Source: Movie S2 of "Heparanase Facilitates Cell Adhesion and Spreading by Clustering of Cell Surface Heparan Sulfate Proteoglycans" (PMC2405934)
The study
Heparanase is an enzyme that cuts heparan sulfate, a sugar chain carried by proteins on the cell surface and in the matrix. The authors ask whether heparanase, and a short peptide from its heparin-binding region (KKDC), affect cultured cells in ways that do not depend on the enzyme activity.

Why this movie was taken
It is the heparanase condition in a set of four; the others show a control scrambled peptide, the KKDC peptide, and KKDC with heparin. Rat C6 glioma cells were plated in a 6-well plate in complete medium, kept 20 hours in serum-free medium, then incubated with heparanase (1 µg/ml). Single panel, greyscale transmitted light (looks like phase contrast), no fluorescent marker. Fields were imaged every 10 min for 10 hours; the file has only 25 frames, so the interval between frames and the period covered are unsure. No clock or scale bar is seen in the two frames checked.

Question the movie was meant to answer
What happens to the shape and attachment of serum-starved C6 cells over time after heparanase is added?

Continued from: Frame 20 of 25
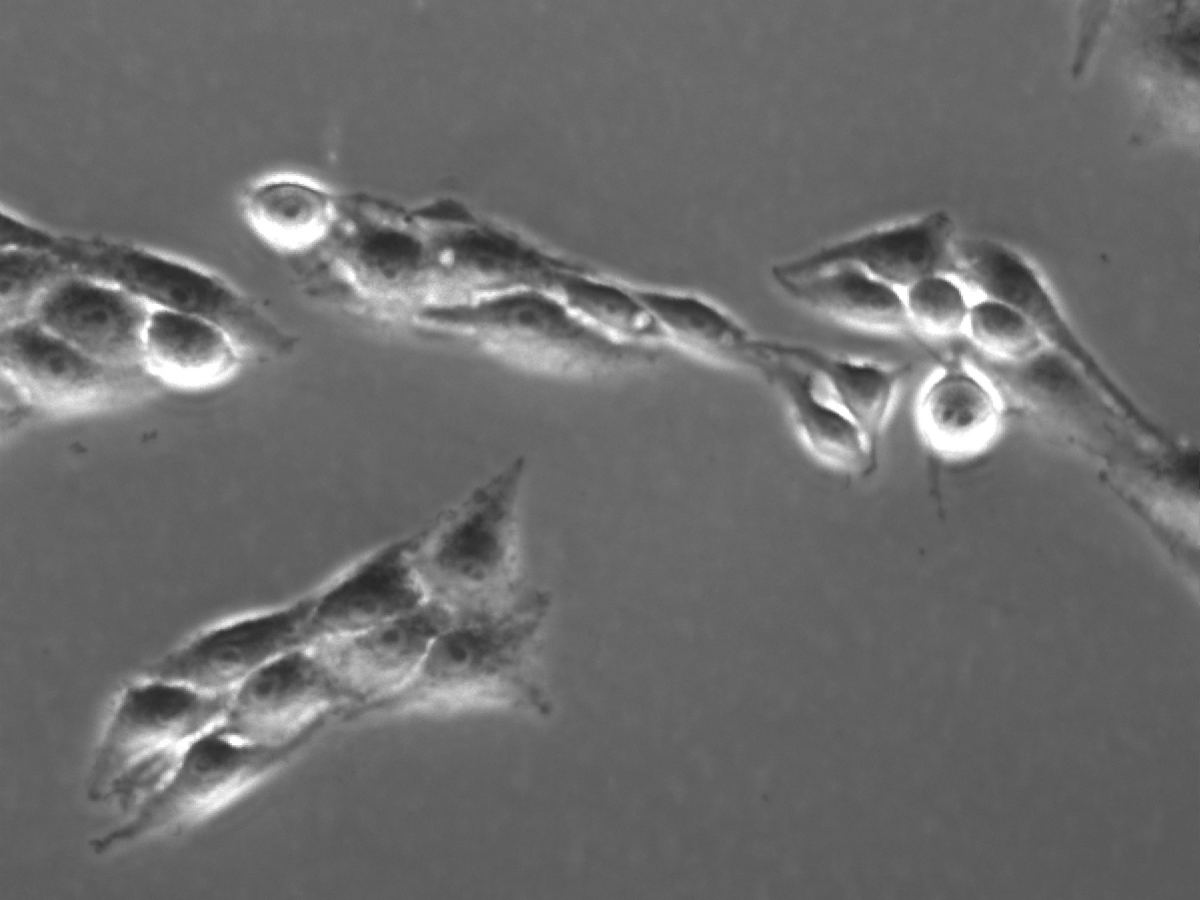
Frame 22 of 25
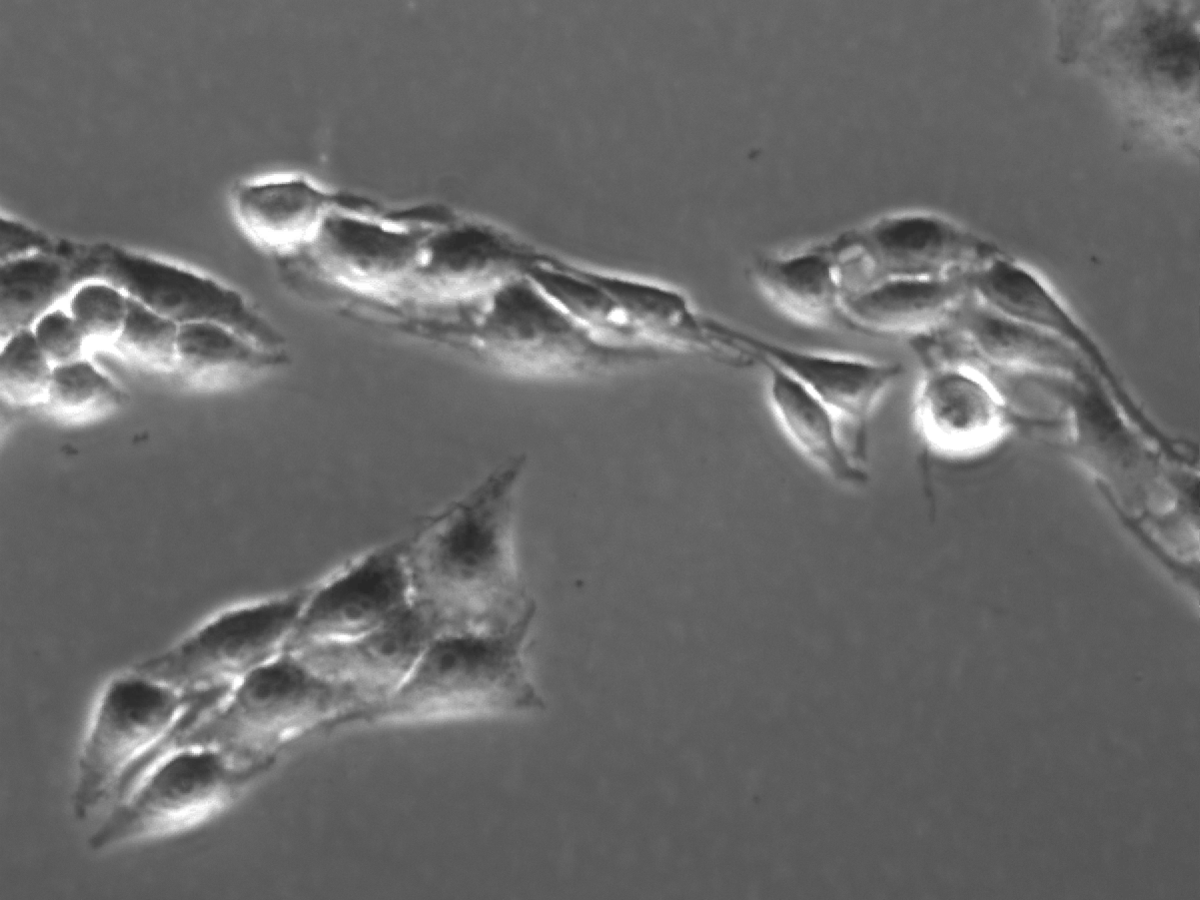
The C6 cells of the left island go through a burst of division, temporarily giving up spread area. The balled cell near its tip is replaced in one step by two compact neighbours, confirming that its rounding was mitotic; both then flatten, and the outer one tapers toward the tip. As that pair appears, a flat cell behind it balls up, and one step later it and the large cell beside it are replaced by about four small rounded cells around a bright cleft. These are most likely two more sister pairs, although exact parentage is unclear.

In the upper chain, the rounded leading cell loses halo and becomes angular without dividing, so contraction now fits better than early mitosis. The compact pair in the right-hand chain elongates and flattens, which suits daughters but does not prove that they are sisters.

The upper-corner cell replaces its narrow spike with a broad lamella, while the lower island stays spread. The persistent round cell's body remains unspread, although a thin fan of membrane and then a dark process now link its side to the neighbouring chain. The process is probably its own, but a neighbour's extension could look alike. Division thus explains much of the rounding, without showing that heparanase stimulates it.

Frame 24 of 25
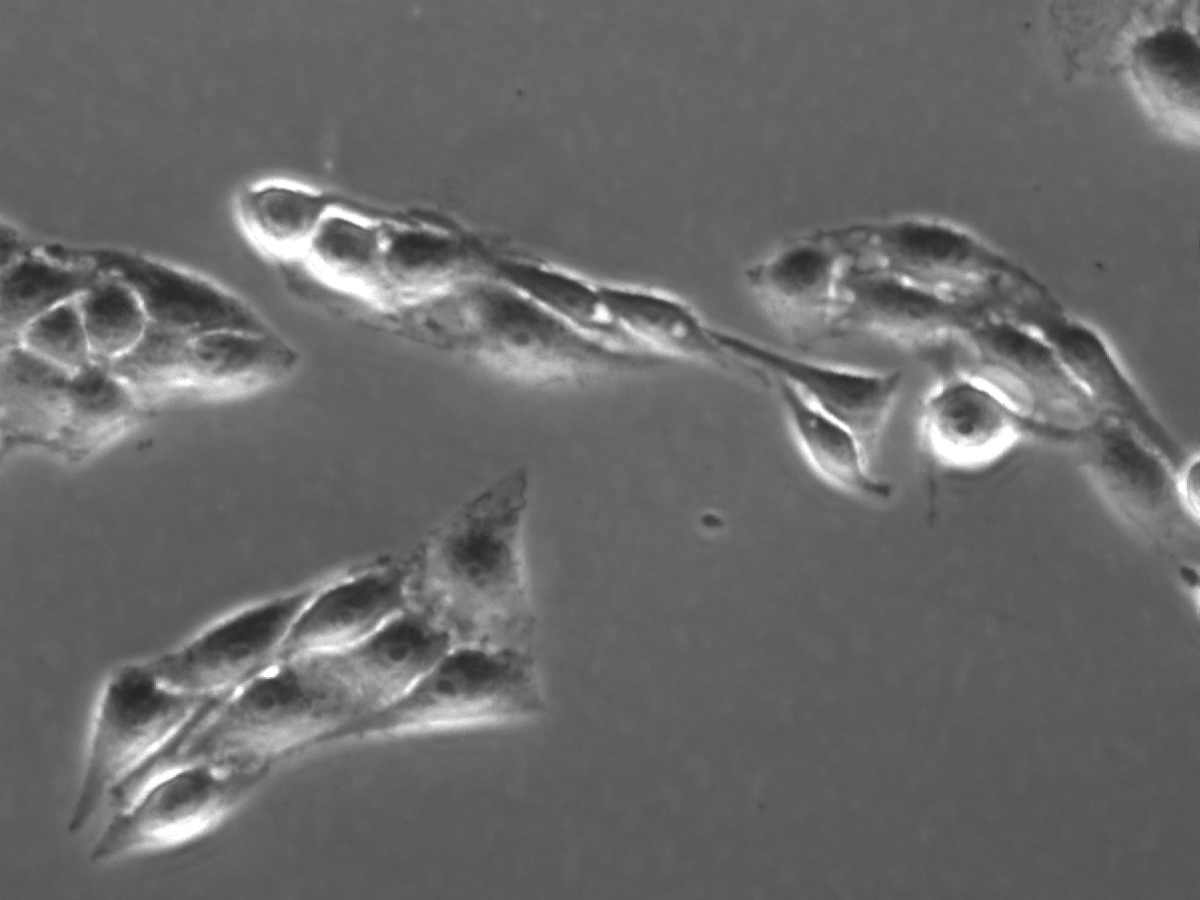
The newborn C6 cells of the left island are rebuilding their spread shape, and position within the island seems to matter. The bright cleft between the recent daughters shrinks to a patch, then closes. Those at the free edge flatten into a broad sheet with a ragged, probably ruffling margin, while the two enclosed ones enlarge but stay compact, pressed into polygons. Open dish probably gives edge cells room for Rac-driven protrusion and new adhesions, whereas crowding restrains the inner pair, though they may simply be slower.

In the lower island, lamella fills the inward curve between the anchored corners, so protrusion now outweighs inward tension there. The right-hand chain's cells near its head also thin.

Contraction continues elsewhere: the upper-corner cell abruptly gathers into a thicker body, leaving a faint fringe, cells behind the upper chain's leader become more compact, and a refractile, rounded cell appears at the far end of the right-hand chain, cut off by the field's edge, so mitosis and contraction cannot be told apart. The persistent round cell still does not spread, although the process linking it to the chain thickens. Spreading dominates but remains reversible; comparison with the control peptide is needed to credit heparanase.

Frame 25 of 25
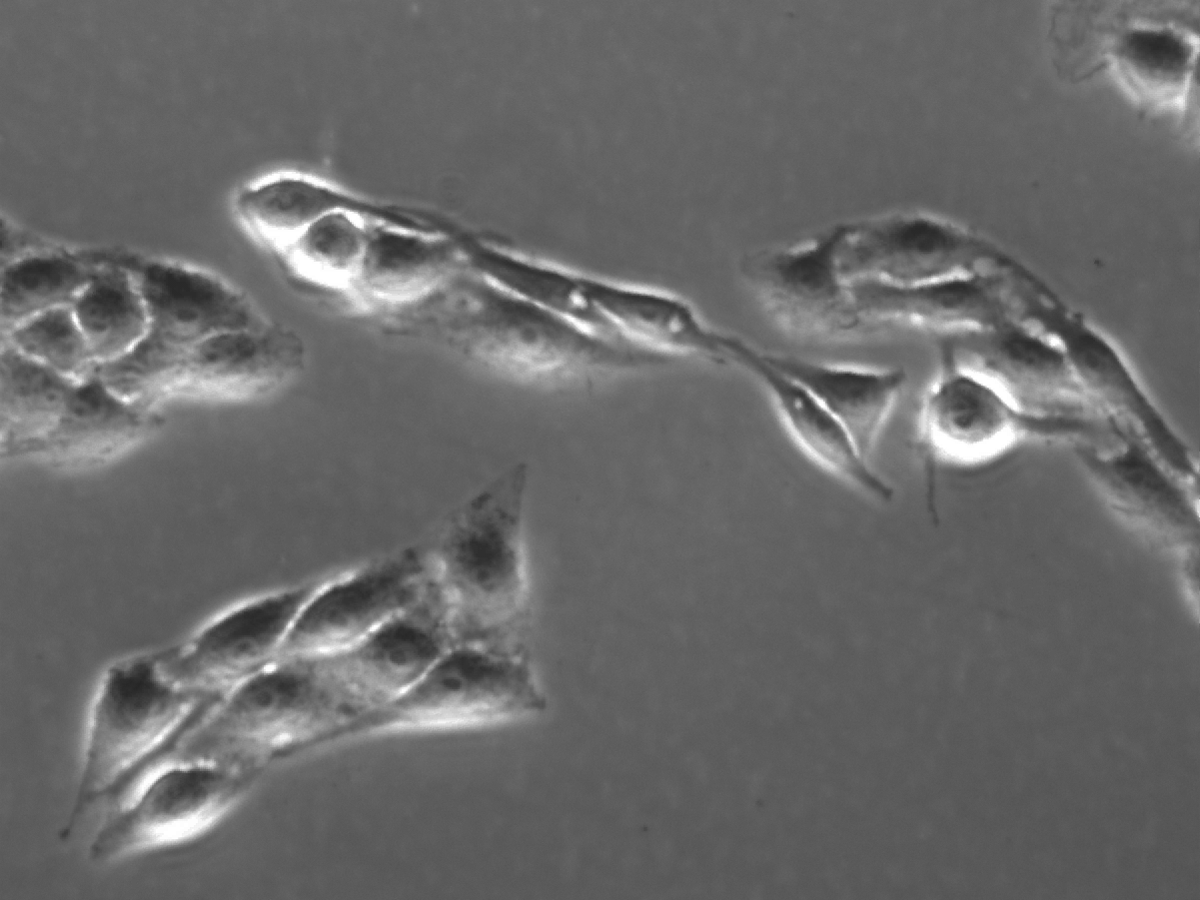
The C6 cells of the left island continue their recovery from division, still unevenly. The outer daughter turns its pointed tip into a blunt, ragged lamella. The two enclosed daughters enlarge slightly and show more detail inside, but keep bright outlines and a polygonal shape, so they lag behind their free-edge neighbours, as expected if crowding limits their protrusion.

The right-hand chain stays flat as its leading cell's front broadens into a pale sheet. The persistent round cell's processes reach out in several directions, one thicker toward the chain, yet its body keeps a strong halo: it can anchor without spreading. In the upper chain, the second cell rounds while the leader flattens. A bright border now crosses the contracted upper-corner cell, perhaps a division.

The lower island barely changes in this last step, but its footprint is about twice that of the first frame, with roughly eight cells where there were six, so its area per cell has risen by about half. Most cells end flatter than they began, although some halo has returned. This is consistent with heparanase promoting adhesion, but neither its causal role nor a non-enzymatic route can be shown here without the controls.

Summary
C6 cells hold the dish through integrins helped by syndecans, whose heparan sulfate can bind heparanase. In other cells, syndecan-4 activates PKCα and regulates Rac1, which drives actin-based spreading (PMC8268284), but none of these molecules is visible here. The frame interval is uncertain: at 10 minutes the file spans about 4 hours, and if it covers all 10 hours, about 25 minutes per frame. Cells that go from flat to cleaved in one step favour the longer interval.

In frame 1 most cells are thick, haloed and narrow-tipped. By frames 4–7 they flatten, nuclei show, and tips open into lamellae. By frame 10 the lower island has anchored corners and a tensed, inward-curved edge, while protrusion and retraction trade off in the chains. Division repeatedly interrupts spreading: cells round, split and reattach, clearly in frames 7, 10 and 16, and probably as three sister pairs in the left island by frames 21–22. Some cells contract without dividing. By frame 25 most islands are flatter than at the start, most daughters have respread at least partly, and one round cell never spreads.

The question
After heparanase, most starved cells flatten, lose halo, extend lamellae and form anchored tips. Halo loss is clearest between frames 1 and 10 and is partly reversed later. The footprint keeps growing: the lower island gains nearly half its area by frame 10 and about doubles by frame 25, while going from about six cells to eight, so area per cell rises by about half. The response is uneven and reversible: cells round for division (frames 16 and 22), the upper-corner cell contracts by frame 24, and one cell stays round throughout.

The movie therefore answers the descriptive question for this one field, but only partly shows what heparanase does. It lacks a pre-treatment period and a certain time base. The archived scrambled-peptide and KKDC-plus-heparin files contain identical frames, so they cannot serve as two separate conditions, and at least one is probably mislabelled. Three isolated cells or groups in that shared field end only about 5–15% larger over 22 frames, and the KKDC field's covered area grows by about half. This direction suits a heparin-sensitive spreading effect, but one field each, at different densities, is not a test. Verified controls, replicate fields and an inactive enzyme would be needed to separate binding from cutting.

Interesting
First, cells divide repeatedly despite starvation, with a probable cluster in the left island. Cells also round and apparently divide in the other movies, so division is not peculiar to heparanase. Heparanase might still raise its rate, spreading might permit it, or sisters might share timing. Count mitoses in matched controls with a cell-cycle reporter or EdU.

Second, one cell bears a short process by frame 8 and a longer one from frame 11, and later seems linked to its neighbours by another, yet keeps a round, haloed body. Its failure to spread is certain; the reason is unknown. It might lack syndecan or integrin, fail to activate Rac, or be damaged. Stain it after imaging for syndecans, paxillin and viability, or use a live Rac sensor.

Third, daughters regain spread shape at different speeds: the lower-island pair within a step or two, one of them beside earlier strands (frames 16–18), the once-round cell's pair much more slowly (frames 10–22), and the enclosed left-island pair still compact at the end. Retained adhesions or free space may guide recovery; I am moderately confident of the difference, less of the cause. Image labelled integrin through mitosis and sever the retraction fibres by laser.

